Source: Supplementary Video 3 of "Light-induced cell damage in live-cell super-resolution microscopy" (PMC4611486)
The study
The authors expose cultured cells to the light intensities used in single-molecule localization (super-resolution) microscopy, varying wavelength, intensity, dose, temperature and labelling, then follow the cells for 20-24 h to see how they fare.

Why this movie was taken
It is one of three example videos of U2OS cells (human osteosarcoma line) used to set up the authors' scoring categories; the others show non-irradiated cells and cells given a lower intensity. Here the cells in the red rectangle, drawn only at the beginning, were irradiated at 514 nm, 1.5 kW/cm2, for 240 s before filming. A field stop limited the light to a field of 65.5 x 65.5 µm; cells outside it were not irradiated. Single greyscale panel without fluorescence colours; whether these cells are wildtype or carry CLIP-H2B is not stated. Filmed after irradiation in an automated live-cell recorder under standard culture conditions. The methods give 0.2 images per min (one per 5 min), but the interval in this file is not confirmed and no clock is printed. Scale bar 50 µm.

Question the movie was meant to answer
How do the irradiated cells look and behave in the hours after irradiation, compared with neighbours outside the rectangle?

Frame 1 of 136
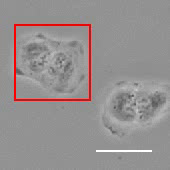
Two small groups of U2OS cells, each apparently a touching pair, are sitting spread on the substrate, and only the pair inside the rectangle has received the light. These adherent osteosarcoma cells normally hold themselves flat through integrin adhesions and an actin cortex, push out thin lamellae to crawl, and round up to divide about once a day. The irradiated pair absorbed roughly 360 kJ/cm2 at 514 nm. In other work, visible light of this kind is thought to excite endogenous absorbers such as flavins and porphyrins, producing reactive oxygen species that damage mitochondria, membranes and other components. The unexposed pair shares the same medium and so serves as the internal control.

At this point the irradiated cells still look alive and attached. Their thin margins remain extended, with darker patches at the periphery that are probably ruffles or thickened edge, and granular organelles cluster around the central nuclear regions. Neither obvious blebbing nor rounding is visible. The neighbours look similar, though more compact, with a broad lamella and a ruffled edge on one side. Whatever damage the light did has therefore not yet collapsed cell shape, so the test is whether adhesion, motility and division persist over the coming hours.

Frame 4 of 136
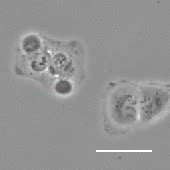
The irradiated cells are losing control of their surface: each now carries a large, rounded bulge, about 15 µm across, most likely a giant bleb where membrane has come away from the actin cortex and cytoplasm has flowed in. The left cell bulged first, in two places. The bulge beside its nucleus then widened and paled, suggesting it took up water, while the one at its corner flattened again. The right cell followed, its bulge rising where cytoplasm had already darkened.

The rest of both cells stays spread, so adhesion has not failed, unlike the retraction and many small blebs typical of apoptosis. Failing ion pumping and osmotic swelling, as in early necrosis, fit better, though membrane rupture is not shown. The nuclear regions look sharper and coarser, possibly from chromatin clumping or cytoplasm draining away.

The unexposed pair stays flat, reshaping its ruffled margin without bulging, which points to the light rather than the medium. At the nominal 5 min per frame, this took about 15 min.

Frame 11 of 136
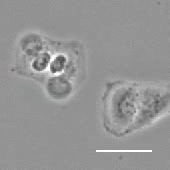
The irradiated cells are now probably dying by a necrosis-like route, as swelling of the surface is joined by shrinkage of the nuclei. The right cell's bleb widened from about 14 to 21 µm, most of it within the first two frames, and then kept growing much more slowly. The left cell's grew less, from about 16 to 19 µm. Both paled, as expected if water entering dilutes their contents, though protein leaking through a permeable membrane would look similar, and only a dye-exclusion test would separate the two. Neither bleb was pulled back in, so the cortex apparently no longer rebuilds beneath the membrane.

The right nucleus has become smaller, darker and bright-rimmed, and the left has also darkened, which favours chromatin condensation (pyknosis) over simple draining of cytoplasm. Pyknosis marks the necrotic death of cells killed photodynamically in other work (PMC4284736). Around them the thin spread sheet keeps almost the same outline, suggesting adhesions that persist passively while actin-driven movement has stopped, perhaps for lack of ATP.

The unexposed pair, by contrast, keeps remodelling its ruffled margin and the contact between its cells over the same nominal 35 min.

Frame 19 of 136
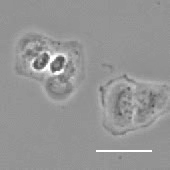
The irradiated cells go on swelling slowly while losing their contents, which fits a membrane that no longer holds cytoplasm in. The right cell's bleb widened only from about 21 to 23 µm, yet lost roughly two-thirds or more of its contrast. Dilution alone would spread the same material over an area about a quarter larger and should cost only about a fifth of the contrast, so leaking protein probably contributes, though phase contrast is not a strict measure of mass. The left cell's bleb also widened slightly, to about 21 µm. Its border faded but can still be traced around patchy, granular contents. Coarse granules, probably clumped organelles, remain between the right nucleus and its bleb. Both nuclei shrank by roughly a tenth in area and look more compact, consistent with continuing pyknosis. The spread sheet has barely moved, as expected of an inert, still-attached remnant.

The unexposed pair remains vigorous: ruffles appear and vanish around its margin, the left cell's upper edge advances, and the right cell's lower edge broadens into a ruffled lamella. Over this nominal 40 min, it has neither blebbed nor divided.

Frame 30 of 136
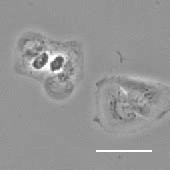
The irradiated cells are now close to inert: their spread sheets and adhesion footprints barely change over a nominal 55 min, as expected of remnants without working actin or ATP. The right nucleus shrinks by about a sixth in area and loses its paler centre, while the left shrinks less, so pyknosis is still advancing. Both blebs keep fading and creep outward, the right to about 26 µm and the left to about 23 µm. Neither has collapsed, so their membranes probably still form sacs, leaky rather than torn open, and water still enters slowly.

The unexposed pair stays motile. Its cells slide past each other, tilting their once straight contact by roughly 30° and blurring its middle, while the left cell's body shifts down and the right cell's up. Ruffles move from the outer left margin to the upper and lower edges as the left cell's thin lamella spreads outward. This probably reflects Rac-driven protrusion with the junction being remodelled; neither cell rounds up to divide.

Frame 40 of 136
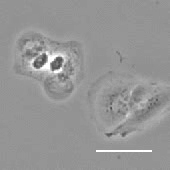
The unexposed pair reverses its earlier sliding and turns about itself, so the motion is not a steady drift in one direction. The contact between its cells, which had tilted one way, blurs midway and reappears tilted the opposite way, a swing of roughly 60° over a nominal 50 min. Meanwhile the right cell's lower ruffle advances about 45 µm along the margin, fastest in the first 15 min, and ends as a pointed, ruffled protrusion reaching beneath the left cell's body. The left cell spreads a thin lamella outward and upward by some 5-7 µm. This probably reflects Rac- and Arp2/3-driven actin assembly shifting around each cell's edge, while the contact yields and is rebuilt. Rotation of paired cells is known from other cultures. Neither cell rounds up to divide.

In the irradiated cells, swelling has come to a halt: the right bleb holds at about 26 µm and the footprint keeps its place. Both nuclei still lose around a tenth of their area, so condensation continues passively in an inert, attached remnant, with no sign of recovery or detachment.

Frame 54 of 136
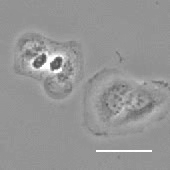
The unexposed pair slows its turning and puts its protrusive activity into spreading. The contact between its cells tilts about another 15° in the same direction over the first nominal 25 min, then roughly holds, partly blurring again at the end. The right cell's pointed protrusion fans into a broad, ruffle-edged lamella beneath both cell bodies. Ruffling appears at the left cell's upper corner, then flattens into a thin rim, and later at the right cell's upper edge, while the left lamella advances about 4 µm. Probably branched actin growth is moving between sites, and new adhesions hold the gained ground. The cell bodies stay close together, and neither cell rounds up to divide.

The irradiated cells change only slowly over this nominal 70 min. Their nuclei lose another 5-10% in area, and both blebs narrow by about 1 µm, the right to about 25 µm, the first hint that swelling has turned into deflation. The footprint persists, as expected of dead but attached remnants. The left cell's lamella now reaches within several micrometres of them, with no contact visible, so a touch cannot explain the narrowing.

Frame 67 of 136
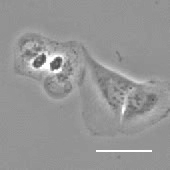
The unexposed left cell reaches the dead pair and uses its edge as a place to spread and grip. A protrusion touches the right remnant within the first nominal 10 min. It then runs about 30 µm up that margin to its upper corner, most of it in the next 10-15 min, before stopping. It follows the remnant's border without visibly crossing or engulfing it, and the dead footprint, nuclei and bleb stay essentially unchanged, so these remnants still resist contact from a moving cell.

Once the tip is held, the upper ruffle disappears and that edge becomes smooth, concave and bright, while the granular cell body is drawn into a triangle pointing toward the tip. This fits actomyosin contraction along an edge anchored at the tip, with the body thickening behind it. The contact with its sister swings by roughly 30° and straightens into a bright cleft, probably because the pull steepens or partly separates the apposed edges. The pair remains together, and neither cell rounds up to divide.

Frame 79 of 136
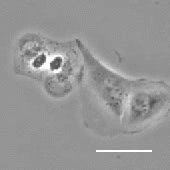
The unexposed left cell keeps its hold on the dead remnant and reinforces it. Roughly 20-30 nominal minutes in, its tip at the remnant's upper corner darkens and pushes about 5 µm further, then stays in place. The darkening means locally thicker material, probably a ruffle or cytoplasm drawn into the tip. The edge behind it remains smooth, concave and bright while the granular body stretches into a longer, narrower wedge, supporting sustained actomyosin tension against a firm anchor.

The sister does not follow. It ruffles and spreads along its upper edge, and the gap between the two cell bodies opens, narrows and ends at roughly 8-10 µm, broad and pale. The contact is probably being thinned by opposing pulls, but thin lamella still spans below it, so separation is not shown. Neither cell rounds up to divide.

The irradiated remnants still withstand the neighbour's grip. The right bleb narrows by about another 1 µm and its free lower rim recedes, probably slow deflation, since the left bleb, which no living cell touches, is also smaller than at its peak.

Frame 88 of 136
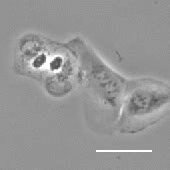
The unexposed left cell stops merely holding the dead remnant and starts spreading onto, beneath or against its corner. Its narrow tip broadens by the third or fourth nominal 5-min step, sending a ruffle about 8 µm along the remnant's upper margin. Most of that ruffle withdraws again in the last steps, but the broadened lobe stays. A dark, curved boundary now cuts across the corner toward the right nucleus. The cell has therefore either overlapped the dead sheet or pushed it back, so that corner no longer resists the neighbour as in my earlier notes. Phase contrast cannot separate these, and engulfment is not shown.

The granular body follows by roughly 7 µm, the wedge widens and its concave edge bows less, while the lower lamella thins and pulls in slightly. This suggests the cell is moving its mass toward new adhesions. The gap to the sister shortens to a narrow bright slit with thin lamella above it, so the pair has not separated, and neither cell divides.

The remnants' nuclei barely change, and the right bleb narrows slightly further, to just under 23 µm.

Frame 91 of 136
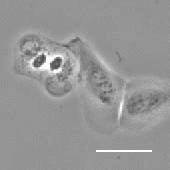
The unexposed sister cell stops ruffling and flattens, while the left cell keeps moving its body toward the dead remnant. The sister's upper ruffle disappears within the first nominal 5 min, and its lower one shrinks to a corner patch, then is gone. Its tapered dark body becomes a rounder, more even oval within a smooth, pale lamella. Upward-folded ruffles have probably settled or been withdrawn, and the cytoplasm has spread thinner.

The left cell's granular body does not move in the first step, then drifts 2-3 µm toward the remnant over the next two and narrows, which suggests intermittent, gentle actomyosin pulling. The contact with its sister lengthens, shortens, then ends as a straight bright slit of roughly 25-30 µm, so the apposed edges are probably being drawn steep or slightly apart; separation is not shown. The tip at the remnant's corner flickers between thin and dark without a clear further advance.

The dead nuclei and bleb remain unchanged, and neither living cell rounds up to divide.

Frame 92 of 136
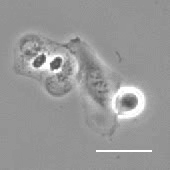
The unexposed sister cell rounds up, most likely entering mitosis, and this is the first sign of division in either group. Within one frame step it gives up its broad lamella and becomes a compact sphere beside its neighbour. The intense halo shows that it is now tall and steep-sided, and its centre has moved roughly 14 µm toward the contact, so the shared junction probably held while the free edges let go. In other cells, Cdk1 activity loosens focal adhesions, and Cdk1 acting through Ect2 and RhoA raises cortical tension to round the cell (PMC6395754), helped by osmotic pressure. The loss of ruffles I read as settling may have been an early part of this. Detachment or death could also round a cell, and chromosomes are not resolved, so only later cleavage would confirm mitosis.

The left cell stays spread: its body shifts about 3 µm toward the remnants, its largest step so far here, and a ruffle appears at its lower corner near the vacated substrate, possibly because the sister's pull or contact has eased. The irradiated nuclei and bleb stay unchanged.

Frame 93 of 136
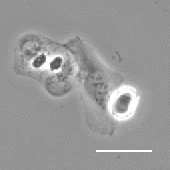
The sister cell stays rounded but lengthens, from a near-sphere into an oval roughly 18 by 12-13 µm across its dark interior, and its centre moves another 5 µm or so toward the left cell. Keeping its tall, smooth surface, with no blebbing or shrinkage, supports mitosis over death. The elongation could be early anaphase, when the spindle and polar cortex stretch the cell, but neither a furrow nor separated chromosome masses are visible, and uneven rounding against a remaining attachment would look similar. Anaphase only one nominal 5-min step after rounding would be unusually fast. The 20-24 h follow-up would suit nearer 10 min per frame if these 136 frames cover it all, making that somewhat less unlikely.

The left cell's ruffles at the remnant's corner and at its lower edge thin, while its granular body stays within about 1 µm of its place, so its advance has paused. The irradiated remnants are unchanged.

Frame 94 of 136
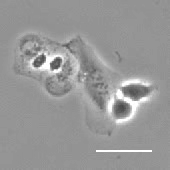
The unexposed sister cell has divided, confirming that its rounding was mitosis rather than detachment or death. Two dark bodies of similar size, about 20 µm apart centre to centre and separated by a bright cleft, now replace the single oval. They lie along that oval's long axis, so its elongation probably was anaphase. An actomyosin ring at the cell equator presumably closed between these frames; a midbody bridge and final abscission are not resolved. The daughters already differ: the lower one is still round, while the upper has stretched to about 25 µm with a pointed outer end, probably respreading as Cdk1 activity falls and adhesions re-form.

Rounding to cleavage took only two or three frame steps, too fast for U2OS at 5 min each. Metaphase to anaphase alone takes about 20 min in other cultured cells (PMC6395754), and three divisions in the study's video of non-irradiated cells are just as brief in frames. My nominal durations are therefore probably too short.

The left cell stays spread, with little net movement, and the irradiated remnants are unchanged. The shared medium therefore supports division, strengthening the case that light killed the exposed pair.

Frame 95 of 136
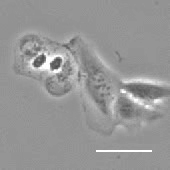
The daughters are leaving mitosis by flattening back onto the substrate, and the lower one, which lagged a frame ago, is now the thinner of the two. It has changed from a sphere about 16 µm across into a pale sheet roughly 40 µm long with a granular centre, and has lost most of its halo. The upper daughter stays thicker and stretches from about 25 µm to more than 40 µm, running out of view away from the left cell. Falling Cdk1 activity probably lets cortical tension drop and integrin adhesions re-form, while actin pushes the margins outward. A bright cleft, about 30 µm long, still separates them; whether a midbody bridge persists is not resolved. Respreading this far in one 5-min step would be very fast, further supporting a longer frame interval.

The left cell stays spread: its granular body shifts some 2 µm toward the daughters, while its tip at the remnant's corner darkens again, probably renewed ruffling. The irradiated remnants are unchanged.

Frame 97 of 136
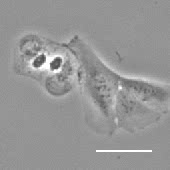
The two daughters complete most of their return to the interphase shape, becoming thin, adherent cells that rebuild contacts with each other and with the left cell. Most flattening comes in the first step: the bright cleft between them fades to a pale band, and by the second it is only a faint, partly lost boundary, so their facing sides are no longer steep and have probably met or overlapped. The lower daughter fans into a broad lamella with small edge ruffles, its lower margin advancing roughly 8-10 µm. The upper one thins more slowly, and its organelles become visible as granules. Falling cortical tension and renewed actin-driven spreading would explain this; abscission remains unresolved.

The daughters' border with the left cell lengthens and straightens, and the upper daughter's edge joins the left cell's concave edge in one smooth arc, suggesting tension shared across a re-formed junction. The left cell's body barely moves, though a dark thickening, probably a ruffle, strengthens beside the remnant. The irradiated remnants are unchanged.

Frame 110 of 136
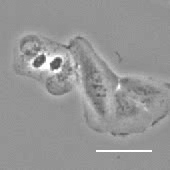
The daughters finish returning to interphase while their neighbour spreads its foothold at the dead remnant. The upper daughter flattens over the first few steps, losing most of the halo along its free edge and pushing that edge out by 3-4 µm. The lower daughter ruffles along its lower margin and fills the notch beside the left cell, so their lamellae form one nearly continuous arc, and the lower part of their border fades as the sheets probably overlap. The bright cleft between the daughters, which I described as partly lost, returns as a sharp line about 20 µm long, fitting two distinct cells; abscission remains unresolved.

The left cell's pointed tip rounds into a smooth-rimmed lobe, while its granular body lengthens alongside the remnant. Late in the interval its concave edge loses its halo and gains a dark rim, suggesting that protrusion is replacing some contractile tension.

The irradiated nuclei hold their size, but the blebs are deflating. The left one has shrunk from about 23 µm at its widest to 20 µm, with a sharper, darker rim. No living cell touches it, so the loss is probably passive, with water and remaining contents leaking away through a failed membrane.

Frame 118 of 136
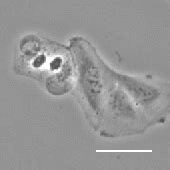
The three living cells knit together more tightly, sealing the notch where the left cell and both daughters met. The bright spot there weakens, and around the last two or three steps the kink beside it fills out by about 3 µm, leaving the left cell and upper daughter with one smooth, dark-rimmed edge. This probably reflects local protrusion and overlap across a rebuilt contact.

The left cell's lower lobe thins and straightens, while higher up its lamella advances roughly 6 µm toward the dead right cell's bleb and its body narrows and shifts a few micrometres that way. The lower daughter's marginal ruffle moves about 10 µm toward the vacated corner, mostly by mid-interval, probably as protrusion shifts there.

The daughters' cleft lengthens to about 20-25 µm, confirming two distinct bodies. A dark granule beside it could be a midbody remnant, but a similar one appears in the left cell, so a vesicle is equally plausible.

The irradiated nuclei and blebs remain unchanged.

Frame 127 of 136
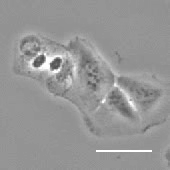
The living cells' smooth shared edge gives way and their borders are drawn steep again, so the sealing I described at frame 118 was transient. Within the first step a bright seam appears between the left cell and the upper daughter, then a sharp kink persists where the three cells meet. The daughters' cleft brightens to about 28 µm, while the lower daughter's body narrows and darkens beside it. Late on, a second bright line separates it from the left cell. Actomyosin tension is probably steepening the apposed edges, though small gaps would look similar; the cells have not dispersed.

Meanwhile the left cell's lamella extends along the lower side of the dead right cell's bleb, whose round outline becomes partly lost there. It is either overlapping or deforming the bleb; engulfment is not shown. The left cell's dark tail withdraws by roughly 20 µm, mostly late, leaving a more compact body, and its upper lobe becomes pointed again. The dead nuclei and the left bleb remain unchanged.

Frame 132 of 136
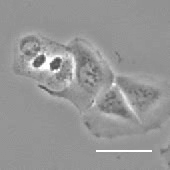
The left cell pushes its leading edge around the lower side of the dead right cell's bleb. Small dark thickenings appear along that edge first; in the last two steps they join into one ruffle of roughly 25 µm, its tip several micrometres past the bleb. The bleb's lower rim lies about 4 µm further in, and its round outline is sharper again. The untouched left bleb moves by well under 1 µm over the same steps, so slow deflation cannot account for this, and the right bleb is probably being pressed inward or overlapped. Branched actin growth guided by the remnant's border fits best. Epithelial cells elsewhere can engulf dead neighbours, but no closed cup is shown.

The lower daughter's body widens from a spindle into a triangle, suggesting respreading. The daughters' cleft straightens and lengthens to about 40 µm, while the seam between the left cell and upper daughter shrinks to a bright spot, so tension is probably redistributed between junctions. A notch marks the left cell's lower border with the lower daughter. The dead nuclei are unchanged.

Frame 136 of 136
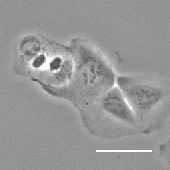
The left cell closes in on the dead right cell from below: its ruffled tip advances about 8-9 µm along the remnant, fastest in the first step, and meets the lower margin. The bleb's lower rim lies roughly 3 µm further inward and its bright side border dims, which supports pressing or overlap. Engulfment is still not shown.

Among the living cells, the left cell and lower daughter lose their visible border. It brightens briefly, then fades in the last two steps as the notch fills into one smooth edge, probably by lamellar overlap rather than fusion. The lower daughter's body narrows to a teardrop, so its respreading was short-lived. Its cleft with its sister shortens to about 30 µm but brightens, and the seam to the left cell lengthens again, suggesting tension concentrated at the three-way junction.

The dead nuclei are unchanged. To the end, the irradiated pair neither recovered, divided nor detached, while its unexposed neighbours stayed motile and divided once. With only two irradiated cells, this illustrates light-induced death rather than measuring its frequency.

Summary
U2OS cells need intact membranes, ATP and working actin to stay spread, crawl and divide. The irradiated pair lost these functions early. Giant blebs rose by frame 4 (nominally 15 min), the nuclei were visibly compacting by frame 11 (50 min), and the blebs then paled while widening, probably through swelling and leakage. The blebs peaked at about 26 and 23 µm around frames 30-40, then slowly shrank and darkened. The nuclei shrank until about frame 60, then changed little. All this happened on a flat, still-attached footprint, suggesting necrosis-like death.

The unexposed pair kept moving actin-driven protrusions around its edges and turned about itself. One cell reached the dead pair between frames 54 and 67 and anchored there. Its sister rounded at frame 92 (7.6 h) and had cleaved by frame 94; the daughters had largely respread by frame 97. The three living cells then repeatedly remodelled their borders, while the anchored cell extended around the right remnant by frame 136 (11.3 h).

All times assume 5 min per frame. The rapid division, three equally brief divisions in the video of non-irradiated cells, and the 20-24 h follow-up suggest nearer 10 min, so true times may be about double.

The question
The irradiated cells blebbed, developed compact nuclei and stopped all active movement. They neither recovered, divided nor detached, while their unexposed neighbours ruffled, migrated and divided. The movie answers this clearly for these cells: frames 1-19 show the decline, frames 30-136 the persistent remnants, frames 40-91 the neighbours' motility, and frames 92-97 their division. The video legend calls this outcome "frozen". It differs from the companion video at 0.49 kW/cm2, labelled apoptotic, where the irradiated pair begins contracting within a few frames, is rounded by frame 12 and collapses into small bright bodies around frames 30-32.

It only partly explains the cause. The neighbours shared the medium, which makes a general culture problem unlikely and supports light as the cause. However, two irradiated cells cannot give a death frequency, and phase contrast cannot identify the death pathway or exact moment of death. Effects of wavelength, dose or labelling need the other conditions.

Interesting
First, death left the cells flat and attached, each with a large bleb that swelled and then slowly deflated, whereas the lower intensity let cells contract and round. Stronger light may have stopped contraction before adhesions could be dismantled, or crosslinked proteins in place. I am confident of the contrast, but not the cause. Membrane-impermeant dye, caspase and ATP reporters, and live actin and paxillin markers would order the events; resistance to detergent or trypsin would test crosslinking.

Second, the living cell spread along the remnant, and the right bleb's lower rim moved inward. Part of this is passive: both blebs were already narrowing before the neighbour made contact, including the left one, which no cell touched. The last 7-8 µm, in frames 127-136, came much faster as the ruffle passed, so pressing, overlap or early engulfment is likely there. Contact is clear; engulfment is unproven. Differently labelled cells, confocal sections, annexin V and Rac inhibition, followed for longer, would help distinguish them.

Third, borders between living cells alternated between faint overlap and bright, steep clefts, especially after division (frames 97-136). Shifting actomyosin tension is plausible, with moderate confidence, but small gaps would look similar. N-cadherin and myosin reporters, traction measurements and laser cutting of borders would test this.

